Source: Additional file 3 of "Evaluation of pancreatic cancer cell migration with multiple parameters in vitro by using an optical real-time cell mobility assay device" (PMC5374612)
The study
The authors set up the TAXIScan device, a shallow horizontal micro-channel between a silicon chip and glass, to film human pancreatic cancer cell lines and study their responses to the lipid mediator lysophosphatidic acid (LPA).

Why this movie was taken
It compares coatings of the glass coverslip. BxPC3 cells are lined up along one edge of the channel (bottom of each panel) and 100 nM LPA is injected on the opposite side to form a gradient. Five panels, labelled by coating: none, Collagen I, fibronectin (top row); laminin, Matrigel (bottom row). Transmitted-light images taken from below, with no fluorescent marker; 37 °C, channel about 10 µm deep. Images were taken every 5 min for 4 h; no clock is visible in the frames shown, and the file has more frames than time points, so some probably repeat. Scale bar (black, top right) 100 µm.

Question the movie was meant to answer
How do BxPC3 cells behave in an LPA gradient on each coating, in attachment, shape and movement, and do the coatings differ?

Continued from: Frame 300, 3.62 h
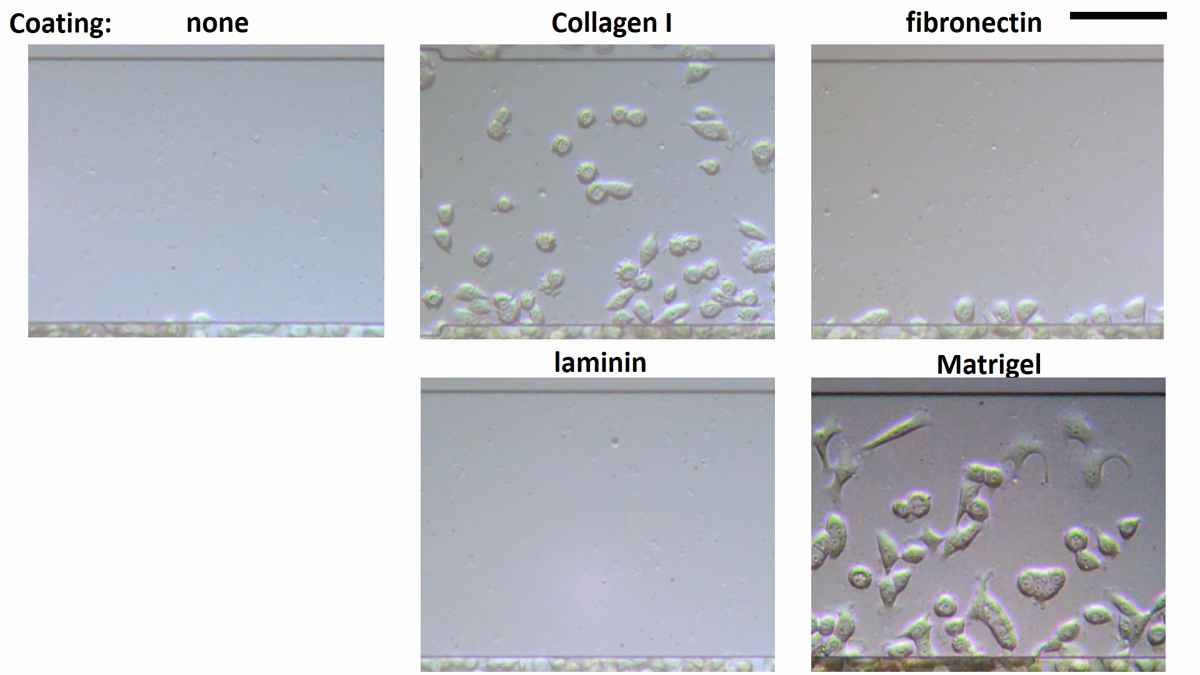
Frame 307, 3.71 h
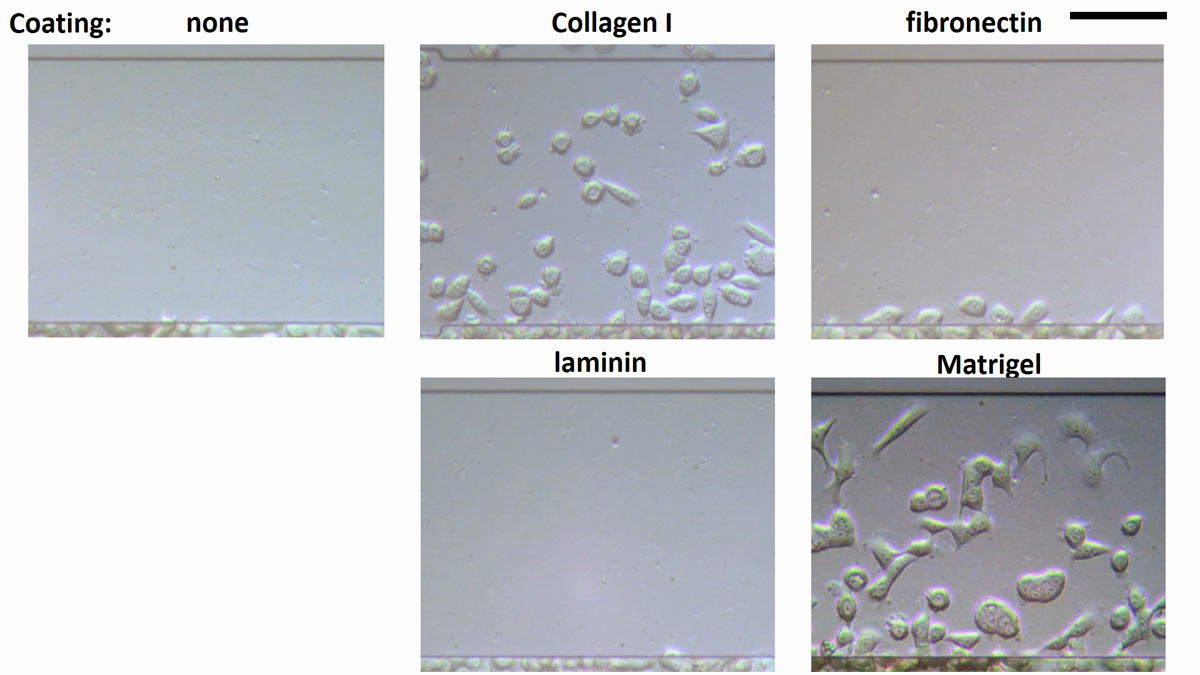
On Matrigel, myosin tension now seems to be winning over adhesion in several BxPC3 cells. A broad, spiky group near the entrance, with several nuclei visible inside, pulls in its long LPA-facing extension within one step and then smooths into an oval mass, and the indented clump also rounds up, with little forward travel. The oblique cell near the LPA side shortens its tail by perhaps 15 µm while its front shifts slightly, so its anchorage is slow to release rather than fixed. Both crescents still hold. Behind them, cells joined by thin strands stretch between neighbours, suggesting that contacts carry load.

On collagen I, polarity stays poorly aligned: one cell near the LPA side rounds and backs away about 15 µm, another moves about 25 µm sideways, and crowded cells near the entrance regroup.

Fibronectin cells reshape without advancing. The bare-glass cell slips back to the lip, further favouring passive entry. On laminin, cells once more push thin margins and then a cap over the lip, again without entering, so they probe this coating but do not travel on it.

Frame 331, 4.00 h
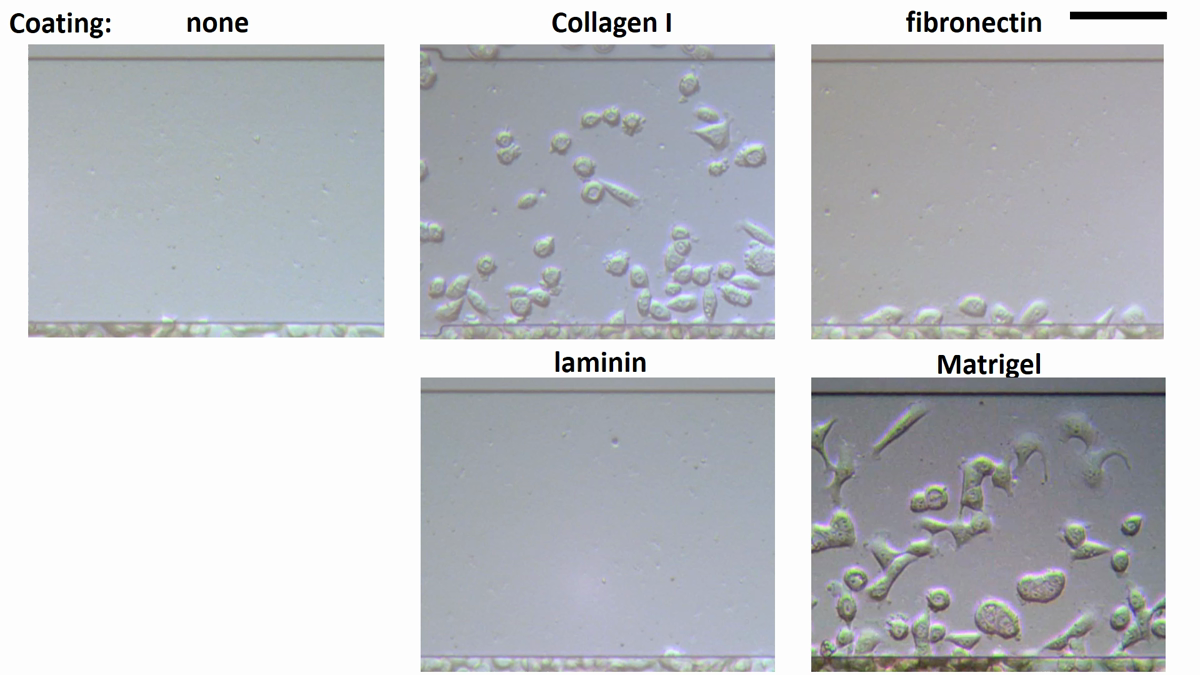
The BxPC3 cells show no change on any coating. Over 17 labelled minutes, the crescents and oblique cell on Matrigel, the spiky rounded cells on collagen I and the tapered cells on fibronectin all keep exactly the same outlines. Cells that reshaped at every earlier 5 min step would not all stop together, so this is the last time point held on screen, not arrest of migration. It is the 49th distinct image, as expected for 4 h at 5 min, so earlier labels run slightly short but the speeds stand: the collagen I leaders kept about 3.2 µm/min while crossing.

The final state supports adhesion as the gate on the LPA response. Cells fill the channel on collagen I and Matrigel, grip but stay near the lip on fibronectin, and barely show at the lip on laminin and bare glass. Collagen I probably lets cells release more readily, while Matrigel holds some too firmly, but average progress toward LPA faded on both, so adhesion alone does not explain the late stall. Without a no-LPA control, the movie shows substrate-dependent motility, but does not prove chemotaxis.

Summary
BxPC3 migration requires integrin grip, actin-driven protrusion, myosin contraction and rear release; these mechanisms are inferred here, since no molecules were labelled. At 0.00 h the cells are mostly round at the entrance, with thin caps over the lip mainly on collagen I and Matrigel. By 0.17 h they spread over the lip on those two coatings, and by 0.80 h lens-shaped cells are migrating through both channels. Collagen I leaders move at about 3.2 µm/min and reach the LPA side before 1.82 h. Matrigel leaders lag, though average advance differs little between the coatings; I could follow one Matrigel cell across the far edge between 2.33 and 2.86 h, while others stretch into anchored crescents.

Average advance toward LPA falls on both coatings, from nearly 2 and 1.5 µm/min before 0.80 h to about zero from 2.2 h, although cells still shift more than 1 µm/min. Collagen I cells mostly become compact, pair up and reshape, while Matrigel cells alternate between anchorage, abrupt contraction and clumping. Fibronectin cells spread reversibly near the lip. Laminin cells repeatedly push thin margins over the lip and withdraw; one or two cells briefly enter or cap the lip on bare glass. The 49 images span 4 h, so labels run slightly short, and the stillness at 4.00 h is a held image.

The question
The movie answers clearly that the coatings differ, but only partly how LPA contributes. Attachment and migration are strong on collagen I and Matrigel, limited to the lip on fibronectin, and nearly absent on laminin and bare glass (0.80, 2.30 and 4.00 h). This fits other work in which BxPC-3 cells adhered and migrated best on collagen I, through α2β1 integrin, while fibronectin gave quite strong adhesion but weak migration and laminin weak to moderate adhesion [PMC2361410]; so weak grip may not be the only limit on fibronectin. Collagen I supports the fastest crossing (0.80 to 1.82 h), by cells that are first lens-shaped, then mostly compact. Matrigel cells are more often flattened, stretched or clustered (2.30, 3.48 and 4.00 h).

Early movement is toward LPA, but that is also the open side, and this movie has no LPA-free panel. In the paper's companion movies on collagen I, cells without LPA still enter but stop about 40% of the way across, while 1-10 µM LPA brings many to the far side, and the LPA-receptor blocker Ki16425 at 50 µM holds cells near the entrance. LPA signalling therefore probably extends the advance on collagen I, but does not account for entry. At the same 100 nM, the companion run took about 3 h to near the far side, against about 1.5 h here, so runs vary. With no measured gradient, one channel per coating and no LPA-free Matrigel or fibronectin, directed chemotaxis on each coating remains unproven.

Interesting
1. Matrigel cells near the LPA side become thin crescents and hold position from 2.30 to 4.00 h, flattening further. Slow adhesion turnover is likely, but high LPA or time since entry could contribute. Paxillin imaging, with LPA concentration varied and ROCK or FAK inhibited, would help separate these.

2. Net advance fades on collagen I and Matrigel at about the same time (1.82 to 2.30 h) while cells stay motile, which points to a shared cause rather than to the coating. Pancreatic cancer cells can break LPA down and shape their own gradient [PMC6863394], and in such systems leaders are directed while followers are not [PMC4794234]. Gradient decay, receptor desensitisation or contacts are alternatives. Replenishing LPA, using a non-degradable analogue and loading fewer cells would test these. On collagen I, fast lenses also give way to compact, knobbly-edged cells; a membrane marker would distinguish blebs from ruffles.

3. On Matrigel, smooth-edged masses with several nuclei visible inside form by 4.00 h. Cadherin-based compaction is plausible, and could mean that epithelial cohesion returns and competes with single-cell migration. Nuclear and E-cadherin labels would check this, and blocking E-cadherin would test whether cells disperse and migrate farther.

